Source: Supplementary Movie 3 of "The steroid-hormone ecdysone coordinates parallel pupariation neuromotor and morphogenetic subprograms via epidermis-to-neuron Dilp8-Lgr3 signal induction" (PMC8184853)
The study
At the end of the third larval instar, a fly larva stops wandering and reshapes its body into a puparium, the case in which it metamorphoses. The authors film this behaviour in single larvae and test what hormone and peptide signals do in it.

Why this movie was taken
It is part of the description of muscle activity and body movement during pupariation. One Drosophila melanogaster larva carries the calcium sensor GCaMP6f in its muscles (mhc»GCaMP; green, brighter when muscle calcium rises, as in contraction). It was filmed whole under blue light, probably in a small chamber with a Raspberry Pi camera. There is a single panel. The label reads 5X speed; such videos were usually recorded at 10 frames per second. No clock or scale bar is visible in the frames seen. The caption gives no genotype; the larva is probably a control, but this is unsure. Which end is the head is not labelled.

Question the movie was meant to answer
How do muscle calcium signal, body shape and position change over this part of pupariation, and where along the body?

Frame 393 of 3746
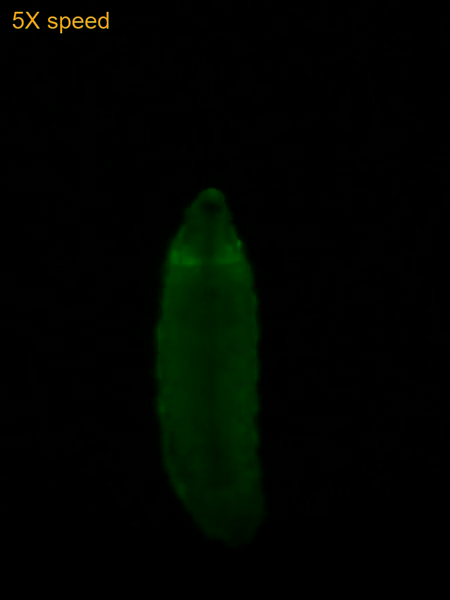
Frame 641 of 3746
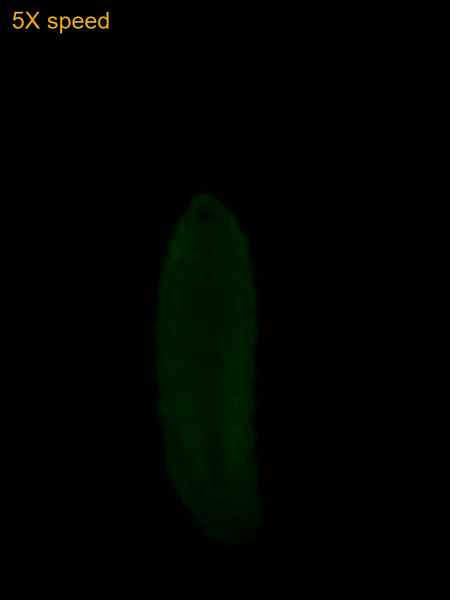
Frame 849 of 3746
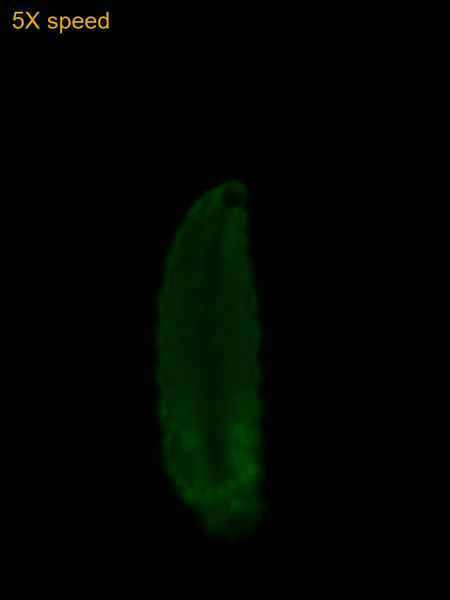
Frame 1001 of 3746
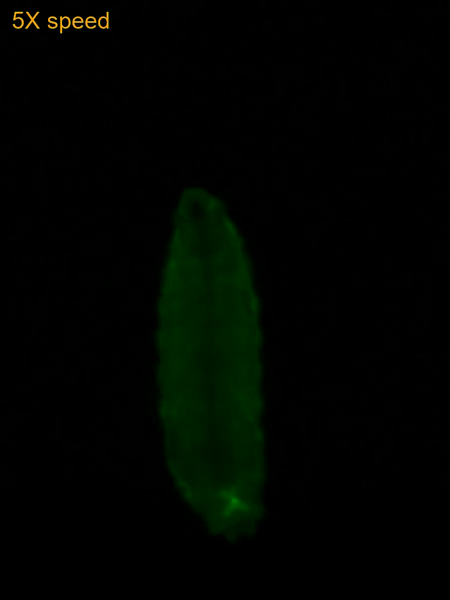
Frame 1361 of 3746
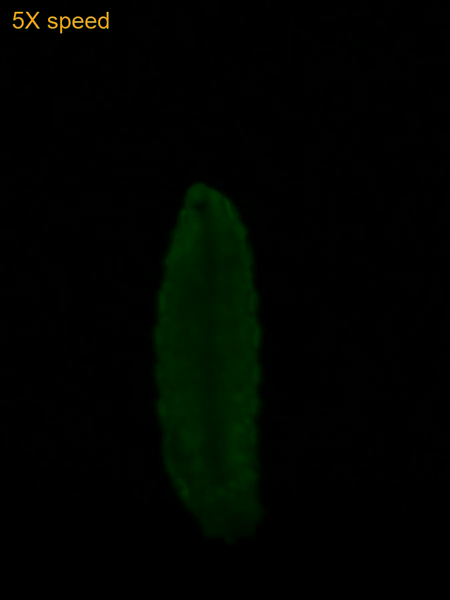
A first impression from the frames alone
Forward waves run without travel, stop before GSB and return during it. Seen: complete tail-to-head waves of about 20 frames recur between the short bouts and between the first four long bouts (last near 2450), with almost no net movement. None is noted from about 2500 to GSB, although whole-trunk bouts continue; at least four occur at about 3500-3620. Inference: a forward-wave circuit may be gated off and then reused for glue spreading. Waves before GSB without travel suggest lost grip or missing coordination of traction rather than a lost wave generator. Alternatives: the chamber prevents travel, or GSB uses a separate generator.

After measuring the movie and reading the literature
Crawling-type waves fade before a larva spreads glue
In one fly larva about to form its puparium, nine tail-to-head muscle waves passed without carrying it forward, none was seen for the next 900 or so frames although whole-body squeezes continued, and glue spreading then brought a different pattern of waves running both towards the tail and towards the head.

What cannot be settled comes first: this is one larva at usable time resolution, no neurons were manipulated, and the belly is not visible. Gating, circuit reuse and lost grip are therefore untested.

What is seen is clear. A larva that has stopped wandering is not motor-silent. Nine bilateral bands of muscle calcium ran from tail to head between frames 379 and 2450, eight of them followed from the rear half. In eight of nine the tail was pulled forward 9-17 pixels and slid back to within about four. Net creep was about one pixel per wave, against about 34 in the crawling reference movie. The paper already says that locomotion falls about an hour before the motor programme, and mentions peristaltic waves among the peaks after wandering stops.

No trunk wave occurs from 2465 until GSB, although four squeezes do. The same kymograph shows all nine earlier waves, so the method is not blind. Yet under a constant rate the gap has P of only about 0.04, with the boundary chosen afterwards. Movie 7 is compatible but not a repeat: its early bands are ambiguous and its sampling coarse.

Two corrections matter. First, the gap is not empty. Front-only bursts persist to about 2906. Between 3193 and 3312, just before GSB, five one-sided bursts behind the head alternate right-left-right-left-right, by about ten grey levels, while the trunk stays even. Movies 7 and 8 do not show this and cannot exclude it. Anterior left-right asymmetry is known from isolated larval nervous systems (PMC4637366), so this would be a recognisable output at a moment not described in what I read.

Second, GSB does not bring back the earlier waves. Activity begins in front, shuttles and extends rearwards; the later cycles run towards the tail and then the head. The source paper describes this: forth-and-back waves from A2, 11-12 in all. PMC11059401 reports forward abdominal waves at glue release.

The best reading, at about 55% as a general rule, is that residual crawling-type output wanes while squeezes and then a distinct GSB pattern take over. Plain 'gated off and reused' is disfavoured by the two-way form but not excluded. What is left as new is modest: the timing of the last trunk waves and the alternating bursts, in one larva. Fig. 6, Fig. 7 and Supplementary Figs 5 and 12 were not opened as images. The useful test is full-rate kymographs, left and right separate, over the last minutes before GSB in the authors' existing control recordings.

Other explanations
1. Active gating off of the forward-wave circuit and its reuse in GSB (first reader). For: four squeezes without trunk waves in between. Against: GSB activity begins in front and runs both ways, so it is not a plain return. Untested. About 15%.
2. Chance gap. For: only 3.3 waves expected, post-hoc boundary, one larva. Against: P about 0.04. About 20%.
3. Sampling missed the waves. For: every 7th frame only. Against: a trunk wave spans 3-4 samples and all nine early waves were seen by the same measure. Under 5%.
4. Body shortening or stiffening prevents waves. For: length falls from about 351 to 306-313 px. Against: trunk calcium waves, not only movement, are missing, and waves appear in GSB at similar length. About 5-10%.
Lack of travel, all untested: slipping or lost front grip (tail recoils); chamber contact; a fixed rear; missing traction muscles; stabilised video (unlikely because head and centroid shift; the stable background, r=0.79 in a check, is not decisive because the larva's glow is also stable).

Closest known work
Nearest: PMC8184853 (opened, the source): same movie; reports stopped locomotion, squeezes, and the two-way GSB waves. Left over: the timing of trunk waves without travel, their absence in the last part of pre-GSB, and the alternating front bursts, all in one larva.
PMC11059401 (opened): just before glue release the motionless larva makes several fast posterior-to-anterior abdominal waves, then semicircular head movements. Same: peristalsis at glue expulsion. Differs: no calcium, no earlier waves or their loss; it reports only the forward direction.
PMC4637366 (opened): isolated larval CNS gives forward waves, backward waves and bilaterally asymmetric activity confined to anterior segments. Same: waves without movement; anterior asymmetry. Differs: isolated CNS, not staged to pupariation.
PMC3156121 (abstract only): forward peristalsis and head sweeps as alternating programmes.
PMC8331185 (abstract only): pupal muscle calcium behaviour, a later stage.

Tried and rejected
Early waves as artefact or duplicated frames: no repeats, sequential bands in raw frames. Waves hidden in 2465-3340 by low brightness: normalised kymograph shows none in the trunk but does show front bursts. GSB as the same tail-to-head waves: rejected, two-way. Speed compared with crawling: dropped, frame times of Movie 1 unknown. Alternating bursts in Movies 7 and 8: the anterior L-R index shows no regular alternation. Movie 7 as a clean repeat of the stop: not accepted. Could not be run: full-rate kymographs, more larvae, ventral view, silencing.

